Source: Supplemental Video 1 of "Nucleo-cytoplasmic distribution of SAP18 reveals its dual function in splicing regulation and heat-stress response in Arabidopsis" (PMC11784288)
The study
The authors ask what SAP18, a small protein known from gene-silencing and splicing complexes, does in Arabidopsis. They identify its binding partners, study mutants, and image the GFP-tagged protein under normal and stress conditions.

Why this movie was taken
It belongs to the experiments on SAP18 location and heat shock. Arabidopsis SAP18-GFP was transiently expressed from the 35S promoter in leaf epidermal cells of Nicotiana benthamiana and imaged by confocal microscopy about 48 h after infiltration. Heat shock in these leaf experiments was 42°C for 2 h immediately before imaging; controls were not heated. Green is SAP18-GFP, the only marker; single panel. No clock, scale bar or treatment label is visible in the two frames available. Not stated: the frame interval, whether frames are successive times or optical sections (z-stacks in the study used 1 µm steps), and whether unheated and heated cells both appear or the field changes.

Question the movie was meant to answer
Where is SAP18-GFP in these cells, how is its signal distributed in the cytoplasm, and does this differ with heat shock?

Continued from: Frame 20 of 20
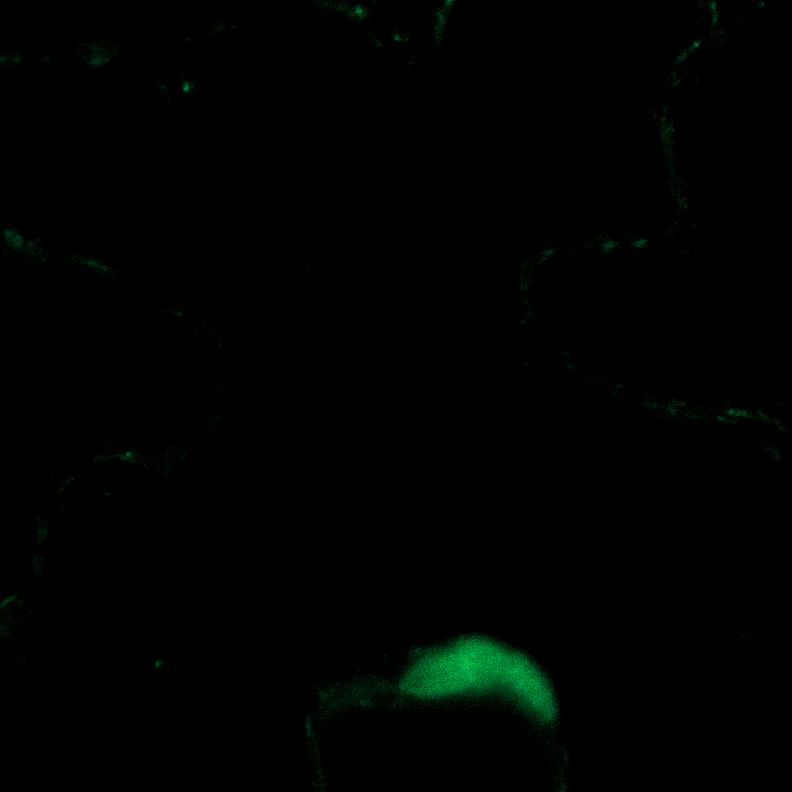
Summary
SAP18-GFP made in leaf pavement cells divides between two pools. Most sits in one large body, probably the nucleus, and a weaker pool fills the thin cytoplasm that the vacuole presses against the wall. Retention in nuclear complexes would explain this, while overexpression or slow passage through pores could supply the cytoplasmic pool. No clock is visible, so times are frame numbers.

In frames 1–5 the peripheral cytoplasm is mostly smooth and continuous, often paired across shared walls. In frames 6–7 two bright patches emerge on the near edge of the far lobe. At frame 8 the field jumps sideways and the nucleus and wall-lining cytoplasm dim together while strands persist. By frame 10 the nucleus recovers, so a change of plane explains this better than protein loss, though the nuclear profile stays smaller. From frame 11 the two patches are back with nearly the same separation, joined by a third, and they keep their places to frame 20 as the film between them fades. From frame 16 nucleus and cytoplasm dim gradually, as bleaching or slow defocus would do. The nucleus looks domed early and crescent-shaped later, hugging a neighbour's lobe, but focus could contribute. The tissue drifts, then partly drifts back, and no net export from the nucleus is detectable.

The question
The movie answers this partly. SAP18-GFP is strongest in the probable nucleus in every frame, though no DNA marker confirms its identity. Its cytoplasmic pool is largely smooth in frames 1–5, but patchy along the walls from frame 11, with a few isolated spots. The patches persist and appear in several cells, so noise is an unlikely cause. They could be SAP18-containing bodies or cytoplasm squeezed between organelles. The first two appear before the abrupt change of plane, so that jump did not create them, but the section was already shifting, so this cannot be read as granule assembly. The heat-shock comparison is not answered: no treatment is labelled and the same cells stay in view.

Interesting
First, the same cortical patches of SAP18-GFP show before and after the nucleus dims (frame 7 against frames 11–20). This could mean cortical bodies, as heat makes the granule protein UBP1b gather into cytoplasmic foci (PMC4911357). It could also mean organelle-packed cytoplasm, since this layer averages only about 100 nm where organelles are absent (PMC11094753). I am confident of the patchiness but not its cause. Free GFP, an mRNA-granule marker and fixed-depth z-stacks, with and without heat, would separate these.

Second, the patches barely move relative to the wall in frames 11–20, although organelles and a cytosol-flow tracer in N. benthamiana cells average 0.6–1.5 µm/s (PMC4591342). They may be anchored, for example at ER–cortex contacts, or streaming may have slowed under stress. Confidence is good for stationarity and low for mechanism, because the frame interval is unknown. Timed imaging with ER and actin markers, and actin disruption, would test it.

Third, the probable nucleus shows no nucleolar gap, although many nuclear proteins leave one. In frames 1–3 the signal is almost free of saturation, so clipping does not explain this; later sections are too thin in profile or too saturated to judge. SAP18 might enter the nucleolus, or the nucleolus may lie outside the plane or be masked by out-of-focus light. Confidence is low. An unsaturated z-stack with a fibrillarin marker would show it.

